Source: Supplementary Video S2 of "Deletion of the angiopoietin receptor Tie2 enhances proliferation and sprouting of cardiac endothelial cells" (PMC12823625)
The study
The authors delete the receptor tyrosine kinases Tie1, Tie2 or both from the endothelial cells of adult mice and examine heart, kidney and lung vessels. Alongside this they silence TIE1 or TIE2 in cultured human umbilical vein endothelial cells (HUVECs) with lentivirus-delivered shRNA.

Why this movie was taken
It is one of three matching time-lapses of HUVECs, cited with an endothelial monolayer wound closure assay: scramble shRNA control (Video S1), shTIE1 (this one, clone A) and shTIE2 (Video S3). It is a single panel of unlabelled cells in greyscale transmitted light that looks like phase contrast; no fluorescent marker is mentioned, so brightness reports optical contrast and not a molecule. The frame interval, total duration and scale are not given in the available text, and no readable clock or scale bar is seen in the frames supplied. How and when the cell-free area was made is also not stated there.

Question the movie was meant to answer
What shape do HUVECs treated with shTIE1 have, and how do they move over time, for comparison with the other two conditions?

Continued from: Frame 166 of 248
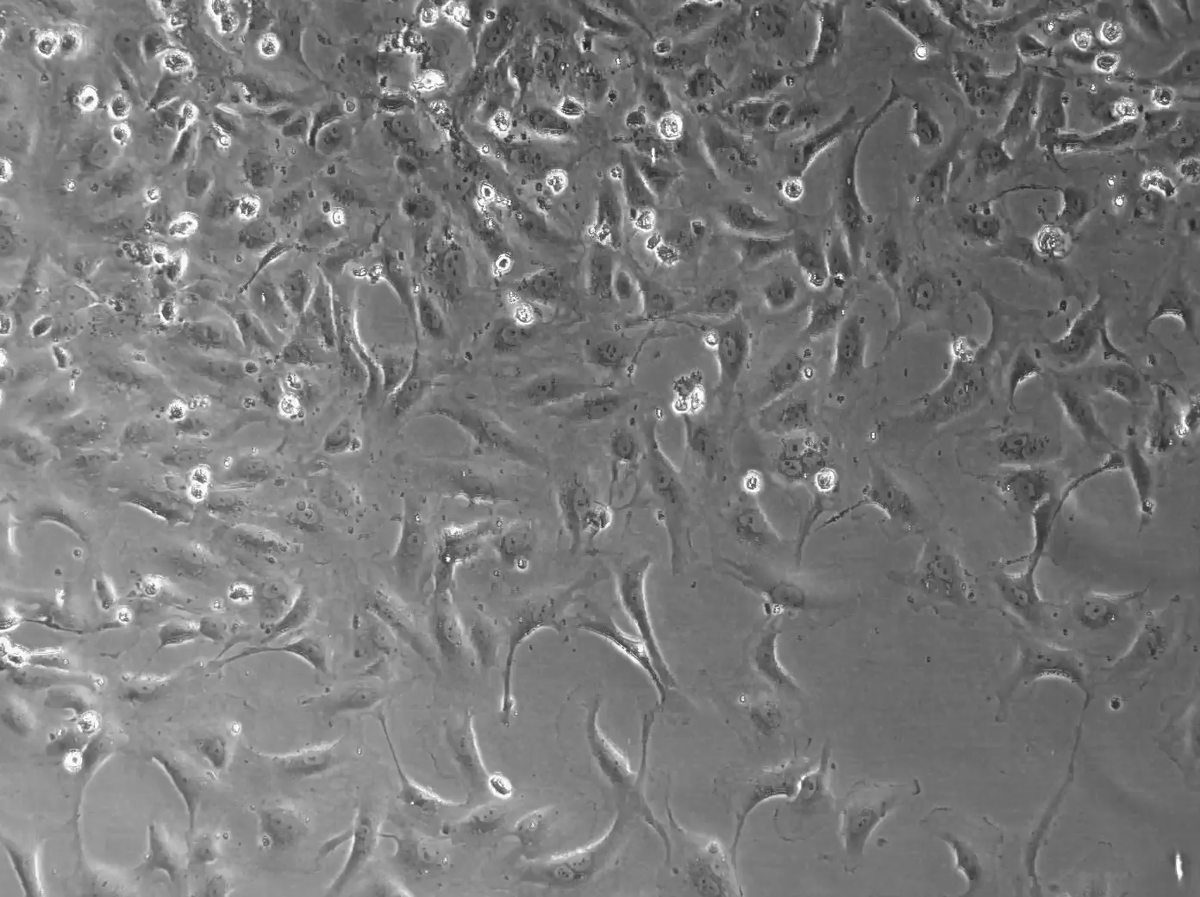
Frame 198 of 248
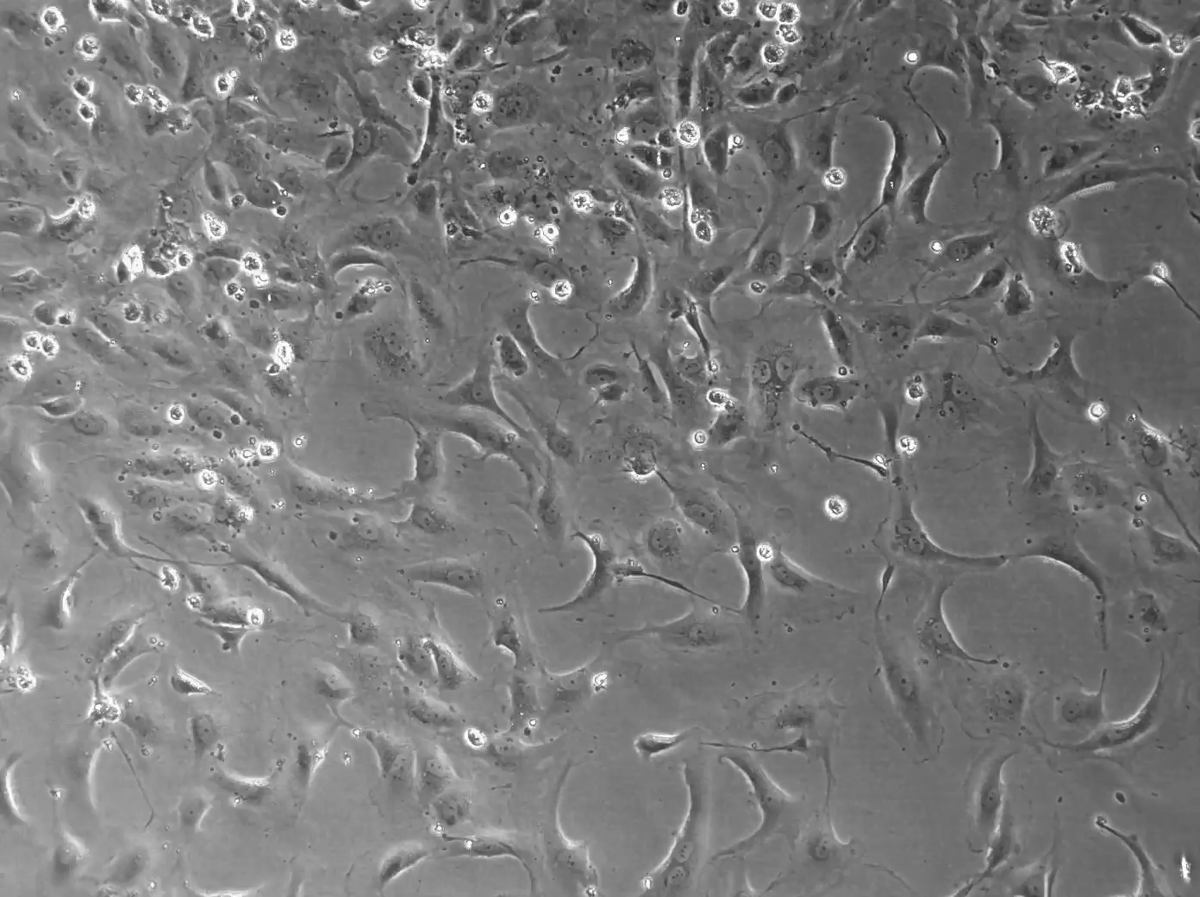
The sheet loosens behind its edge while its cells take over the open space, so ground gained at the front is offset by ground lost behind and total cover hardly changes. Deep in the patch, the oval gap closes quickly, but neighbouring gaps open in turn. The latest become a broad bare area beside bowed, bundled cells. Probably contacts fail locally, and the load shifts to the next weak site as cells pull along their ends.

At the front, cells from the upper group stretch down into the central space, first as columns and long strands, then as linked arcs that divide it into rounded openings. Cells thus gain ground by spacing out rather than advancing as a packed front. The lone far cell keeps its long tail for much of this time, then loses it and can no longer be followed with confidence among its neighbours.

The consolidation on the upper side did not last, because large gaps have reopened there. Whether reduced TIE1 weakens cohesion still needs the control.

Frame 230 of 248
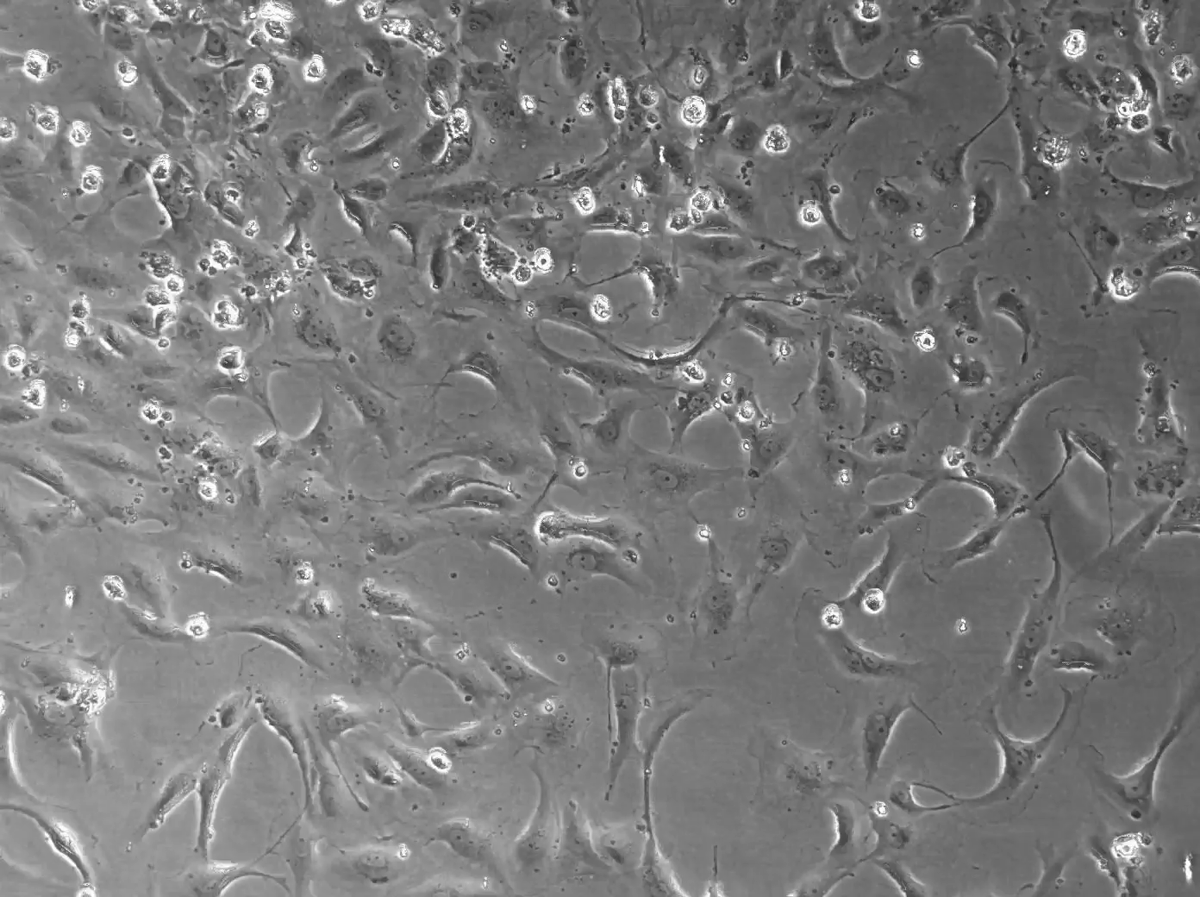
The layer has reached a dynamic balance, with cells closing gaps nearly as fast as others open and little net gain in cover. The broad bare area deep in the patch fills within a few frames as neighbours spread over it. Later, cells nearby part again around a two-lobed gap, split by a thin, pointed cell that holds on between the lobes. Probably spreading repairs the breach, but the new contacts do not mature enough to resist actomyosin tension.

Some cells may also be dying. Just below that site, bright spheres and dark beads already resting on the layer draw into a tight cluster around a rough, contracted cell and then loosen over flat neighbours. Another clumped mass appears and persists at the far lower edge. Both could be apoptotic fragmentation, or unattached bodies swept together by the moving cells beneath them.

In the central space, arcs and strands repeatedly form and dissolve, leaving spindles and wedges around shifting openings. A long strand on the upper side bows into a hoop as a new gap forms. Whether TIE1 knockdown underlies this turnover still needs the control.

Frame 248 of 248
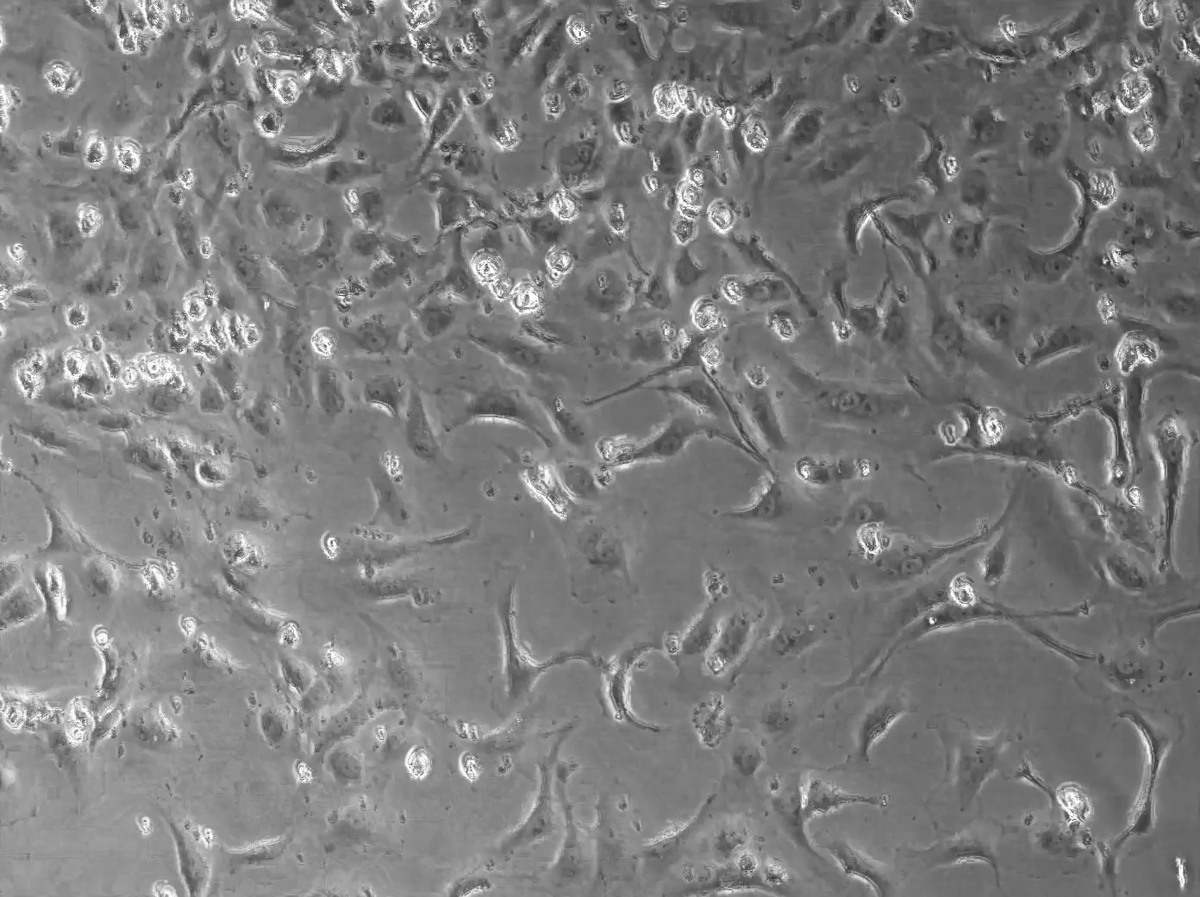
The layer keeps turning over, and the apparent loss of cover at the very end is not established. Repair keeps pace: the two-lobed gap fills as neighbours spread, although a wide gap opens just below it and others follow. On the upper side the bowed strand thins to a fine hoop, which then shrinks as cells spread into its space, probably once its end adhesions slip. At frame 243, before sharpness is lost, thin margins still extend from most cells and open surface is no greater than before.

In the last few frames cells look shorter and more compact, and the central bare space looks wider, framed by thin arcs and crossed strands. Defocus hides thin margins and reshapes bright rims, and the scramble culture loses some sharpness at the same point, so this is not evidence of a collapse specific to these cells. Cells also shift farther between these views than before, again in both cultures. A longer gap between pictures would explain that; real retraction cannot be excluded.

These cells spread, elongate and migrate but never form a stable monolayer here. The scramble cells end with a more even layer, but they started far sparser, so TIE1 loss cannot be singled out as the cause.

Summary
Endothelial cells cover a surface by gripping it, spreading with actin-driven margins, polarising and joining neighbours, while actomyosin tension works against those attachments. Here most cells began as spheres, probably freshly plated, crowded in one patch beside open surface (frame 1). By frame 10 many had flattened and polarised, though some later rounded up and respread (frames 13-30). From frame 18 loose cells stretched into strands and arcs that kept breaking and re-forming, and the patch had nearly merged with the upper group by frame 40. Body movement became clear by frame 56 but seldom held one direction. The populated front moved outward by frame 103, then alternately retreated and advanced (frame 135), while gaps opened and closed behind it. Open surface fell by more than half between frames 10 and 103, then much more slowly, and gain and loss roughly balanced by frame 230. The compact look and wider bare spaces at frame 248 follow a loss of focus and are not established as a real loss of cover. Real times are unknown: no frame interval is given, many frames repeat the one before, and cells change unusually much between the first pictures and between the last ones.

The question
This movie answers the descriptive question partly. HUVECs treated with shTIE1 attach and spread as discs, then become fans, wedges, spindles and long bowed cells with thin processes (frames 10, 40 and 135). They repeatedly repolarise, and they gain ground by spreading, linking end to end and incorporating outlying cells more than by advancing as a packed sheet. Gaps persist even among crowded cells, and no lasting monolayer forms (frames 71-243). No speed or persistence can be measured without a time base and scale.

The companion movies help only in part. Scramble cells also start as spheres and pass through discs, wedges and spindles with thin processes, so these shapes are not peculiar to shTIE1. They end in a more even layer with fewer large, smooth-edged holes and few bright round bodies, whereas such bodies persist here. The shTIE2 cells look longer and thinner, in parallel bundles and crossed meshes. However, the scramble field starts with far fewer cells and no dense patch, each condition is one field, and knockdown is not visible. In other work Tie1 restrains Ang1 access to Tie2 and its loss enhances Ang1 signalling (PMC3250418), so the two knockdowns need not look alike. Because all three movies start with unspread cells, none shows closure of a pre-formed wound.

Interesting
First, linked cells repeatedly frame rounded openings with concave borders (frames 40, 135 and 230). They probably carry actomyosin tension between anchored ends, resembling early network formation. I am confident of the geometry, moderately of the cause. Laser cutting, ROCK inhibition and traction-force imaging would test it.

Second, gaps open and close inside the crowded layer (frames 71, 166-230), one staying open for nearly twenty frames (about 143-161), so density alone does not secure contacts. Immature VE-cadherin junctions, weak matrix adhesion or local cell loss could explain this; Tie1 and Tie2 both associate with endothelial integrins in other work (PMC5047623). I am confident of the turnover, unsure of the cause. Live VE-cadherin and paxillin imaging with a death dye, at matched seeding density, plus shRNA-resistant TIE1 rescue and a second clone, would separate these.

Third, some spread cells round up and flatten again (frames 13-30). In two places a pair of flat cells emerges from a rounded mass, but each time two separate cells had come together beforehand, so loss and recovery of adhesion explains them better than mitosis. I am confident of the reversibility; divisions elsewhere in the field remain possible. Labelled histone and membrane markers, with tracking, would count them.

